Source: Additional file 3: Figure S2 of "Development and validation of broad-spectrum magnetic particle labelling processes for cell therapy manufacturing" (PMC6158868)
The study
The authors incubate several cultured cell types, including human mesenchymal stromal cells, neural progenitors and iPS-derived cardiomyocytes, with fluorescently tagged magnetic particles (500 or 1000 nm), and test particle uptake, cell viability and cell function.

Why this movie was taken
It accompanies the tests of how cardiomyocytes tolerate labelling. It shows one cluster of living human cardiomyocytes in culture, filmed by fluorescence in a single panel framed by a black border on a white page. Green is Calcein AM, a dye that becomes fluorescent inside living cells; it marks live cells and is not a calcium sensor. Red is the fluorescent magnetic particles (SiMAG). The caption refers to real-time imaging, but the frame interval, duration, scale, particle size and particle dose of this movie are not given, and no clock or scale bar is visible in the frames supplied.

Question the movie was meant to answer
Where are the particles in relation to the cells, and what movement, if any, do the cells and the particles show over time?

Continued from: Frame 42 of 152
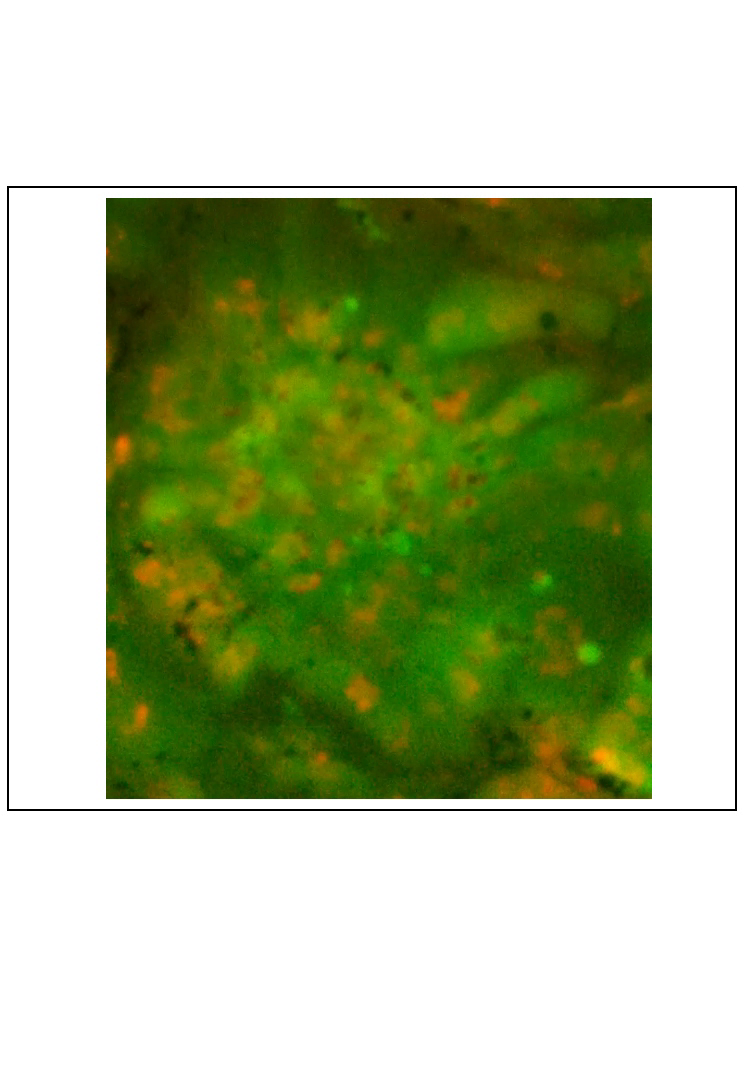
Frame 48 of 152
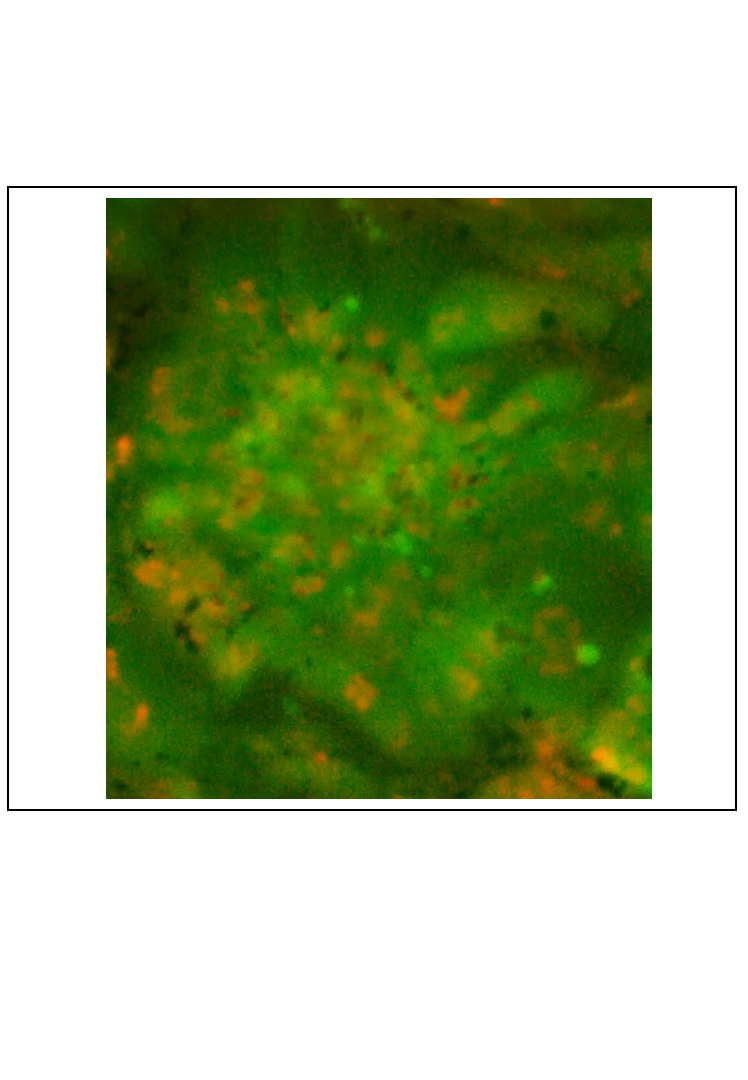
The cluster passes again through the peak of the one recorded contraction. SiMAG clumps on the clump-rich flank go further inward by frame 45, then by frame 48 have slipped back by about a quarter, while the calcein-filled cells stay nearly fully drawn in. The flank therefore does not simply hold its shortened state; it reaches maximum shortening and starts to relax.

The clumps below the core shift away from the clump-rich flank because they too are being drawn toward the centre, from another side. No redistribution of force between cells is needed to explain this. These are the images of frames 11 to 17, so they add no second twitch.

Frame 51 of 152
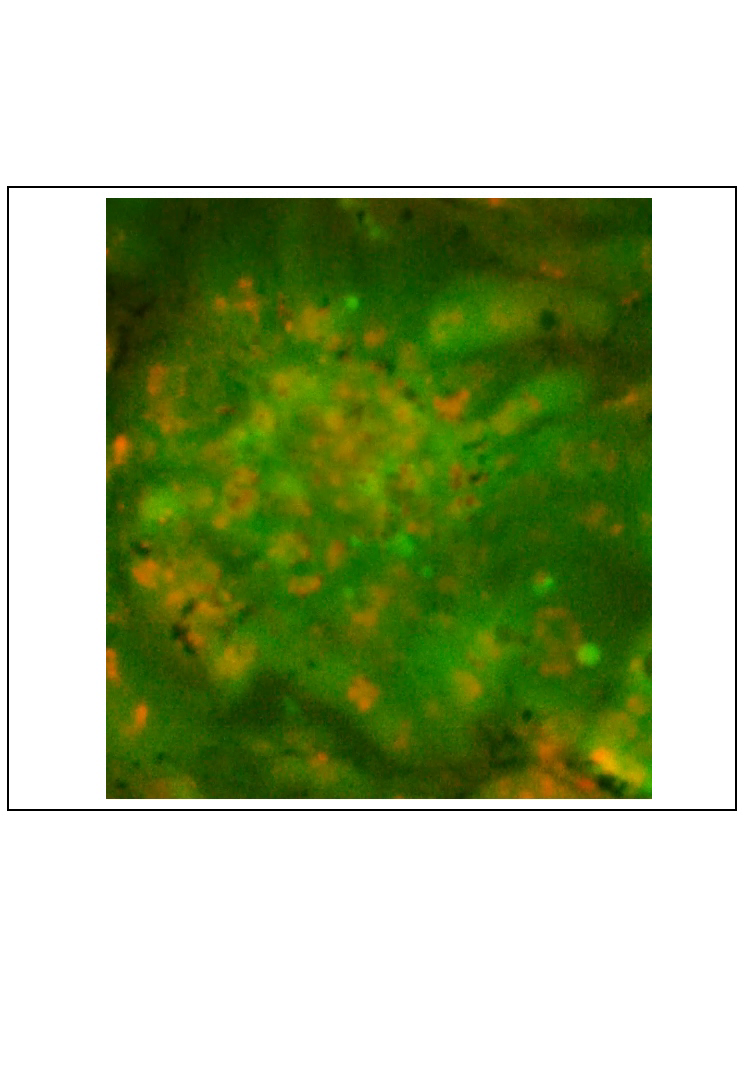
The cluster recoils outward on all sides, repeating frames 17 to 20. SiMAG clumps on the clump-rich flank make most of their return at once, those elsewhere make a smaller one, and the calcein-filled cells lag about half way. It is relaxation, probably from calcium removal and crossbridge detachment, but the same relaxation seen before.

The spacing of about 30 frames between the two apparent twitches is the length of the repeated clip, not an interval between heartbeats. No beating rate or regularity can be taken from it, and neither spontaneous pacing nor external stimulation can be judged. The match in fine grain, which differs between separate exposures, is what excludes a second beat of similar shape.

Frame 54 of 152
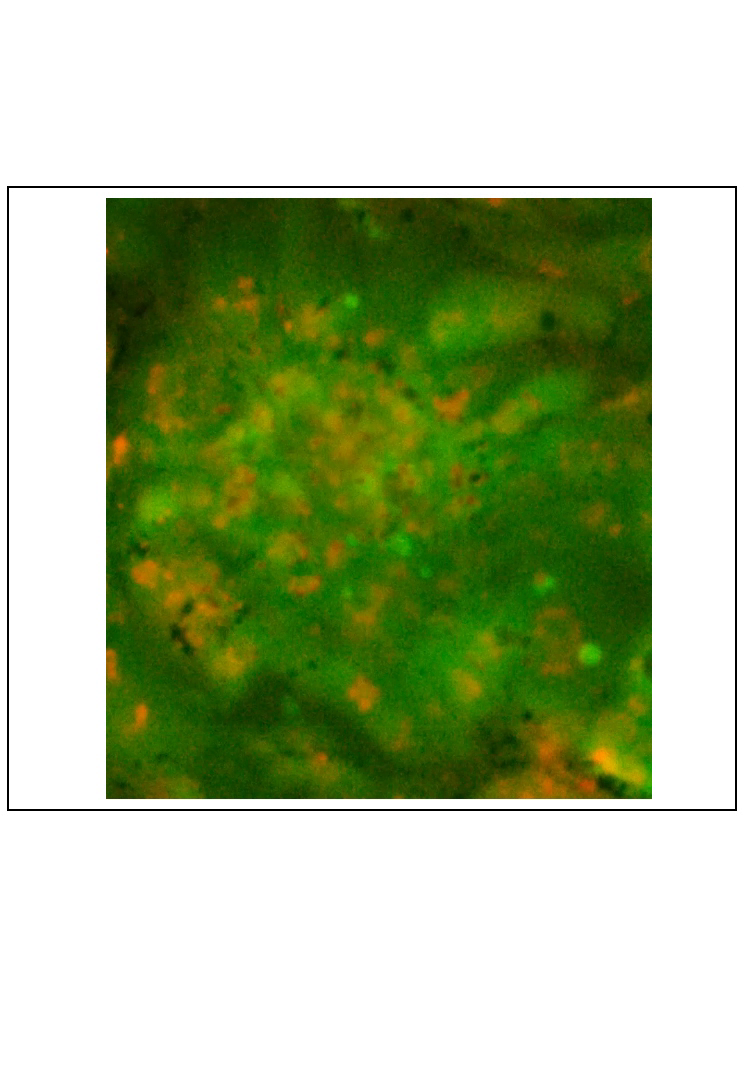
The cluster goes through the tail of its relaxation again, in the images of frames 20 to 23. SiMAG clumps are nearly home, and the calcein-filled cells and dark gaps on the clump-rich flank still ease outward. This movement is a real part of the twitch rather than a focus change, since it continues in the same direction as the recoil and different parts of the tissue move away from the core in different directions.

The sharper detail that returns at the same point does not support a change in cell height, because repeating the images repeats the sharpening as well. No third contraction could be expected on biological grounds from this footage.

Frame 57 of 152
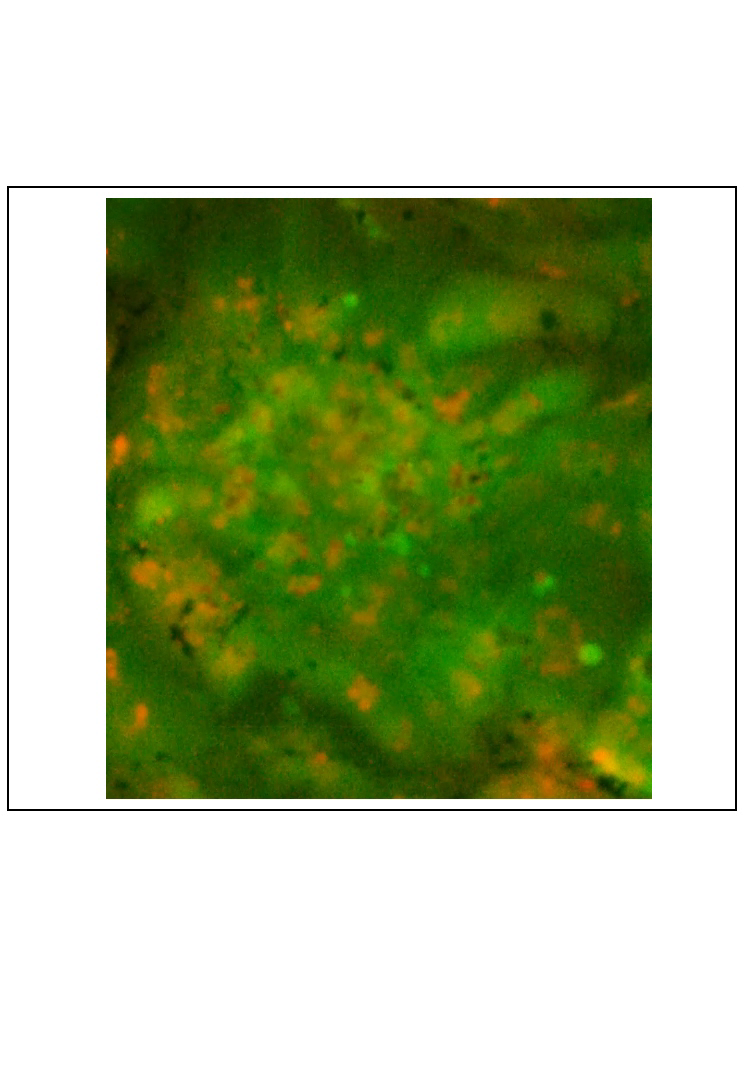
The cluster settles to rest for the second time on screen, in the images of frames 23 to 26. The calcein-filled cells complete the last slight outward movement, and the SiMAG clumps lie where they lay before contraction. This again fits a diastolic state with few attached crossbridges, though calcium is not measured.

The similar timing of the two resting phases reflects the repeated clip, so it does not allow the next beat to be predicted. The SiMAG clumps stay beside the same calcein-retaining cells, with no new evidence on uptake versus surface binding.

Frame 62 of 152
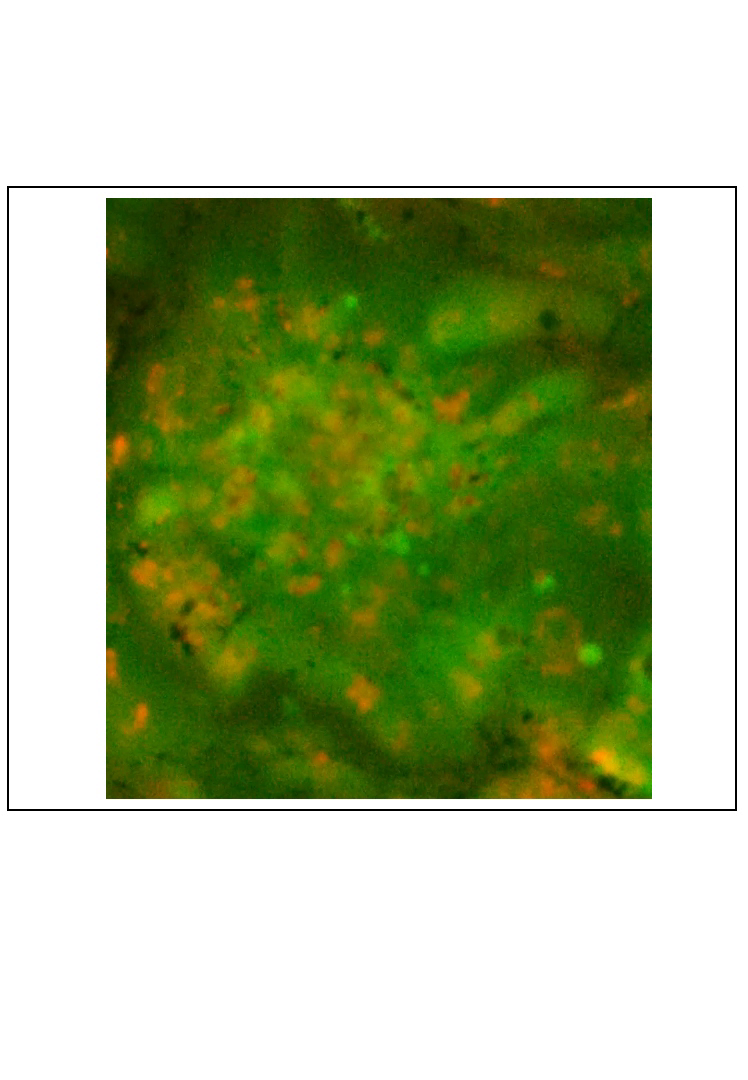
The cluster remains relaxed until frame 61, and at frame 62 the clip begins a third time with the same image as frames 1 and 32. The calcein-filled cells on the clump-rich flank jump a little toward the core and the core's calcein brightens by about 3 per cent in a single step, while the SiMAG clumps stay put.

The brightening is therefore the return from a relaxed core to one that has just begun to compact, not a response of the cells at that moment and not a calcium signal. The quiet stretch before it is the same rest already seen, so it neither lengthens the pause nor tests regularity.

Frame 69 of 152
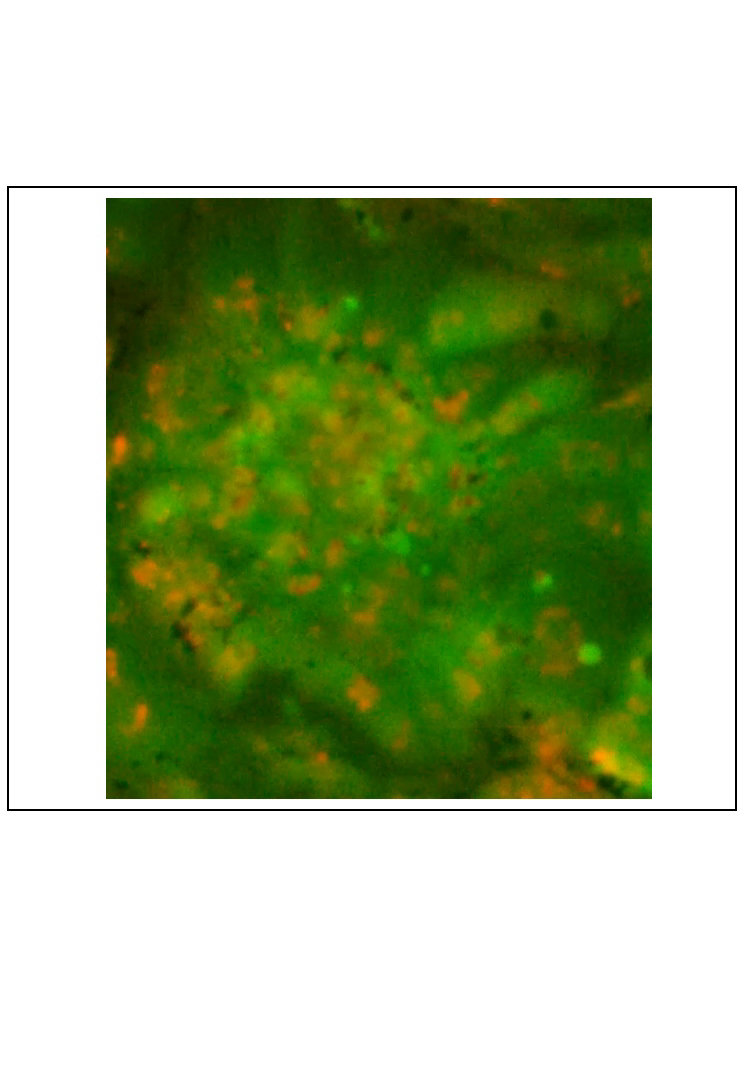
The cluster shows the onset of the same recorded contraction a third time, in the images of frames 1 to 8. The calcein-filled cells and dark gaps on the clump-rich flank move toward the core and those on the other sides edge inward, while the SiMAG clumps keep their resting positions. The shift involves most of that flank, so it does not show a few cells shortening ahead of the rest.

The recurrence of grain along with movement settles that this is repeated footage, not a third beat. A further inward stroke would confirm the editing, not a rhythm. Calcein retention and particle attachment have been watched over only one twitch.

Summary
Cultured cardiomyocytes shorten when an action potential raises cytosolic calcium and activates crossbridges, then relax as calcium is removed. Here one such twitch is recorded. Calcein-filled cells are already starting inward in the opening image; cells and SiMAG clumps converge on the core from all sides, peak at frames 14–16, recoil mainly by frame 20 and are at rest by frame 26. The flank opposite the elongated cells, rich in clumps, moves about three times as far as the other sides. The core shrinks by about 7 per cent in area at the peak and its calcein brightens by about 5 per cent, which fits compaction, not calcium.

Everything after frame 31 is a replay. The file holds nine different images, most held for three frames, and they run five times, starting at frames 1, 32, 62, 92 and 123, with the same grain each time. The movie is therefore good evidence for one twitch, but gives no regular beating and no rate.

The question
The movie answers the question partly. SiMAG clumps lie over and among living, calcein-retaining cells, unevenly spread through the cluster and its margins. They move inward and back (frames 8–23) along the same directions as neighbouring cells, reach similar peak displacements and return to their starting places without drifting or regrouping. They are mechanically held rather than free. Uptake versus surface binding stays open, since both would ride along and there is no depth information; in glioma cells, similar 1 µm particles were found in membrane-bound vesicles near the nucleus (PMC7870900). Spontaneous rhythm and any effect of labelling cannot be judged from one repeated twitch with no unlabelled control in this movie, and calcein retention is shown only over that twitch.

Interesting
1. Contraction converges on the core but is uneven. The clump-rich flank may contain stronger cells, or be less firmly anchored, or be pulled by a strong centre. I am confident of the unevenness, not of its cause. Traction force imaging, with calcium or voltage recording and then troponin and connexin-43 staining, would separate these.

2. Calcein-filled cells start inward before the SiMAG clumps and return after them. Sliding of particles relative to cells could do this, but the dark gaps show the same disagreement between the two signals, so the dyes were probably recorded at different moments or with different exposures. I am confident of the mismatch and fairly sure it is technical. Simultaneous two-channel recording would settle it. The gaps themselves could be spaces, dead cells or light-blocking aggregates, which brightfield, a dead-cell dye and iron staining would distinguish.

3. Some SiMAG forms ring-like groups that persist through the twitch. They could be vesicles around a nucleus or particles lining a cell surface. I am confident of the rings but not of their location. Confocal stacks with nuclear, membrane and LAMP1 markers would test this, as would comparing labelling at 4 °C and 37 °C.

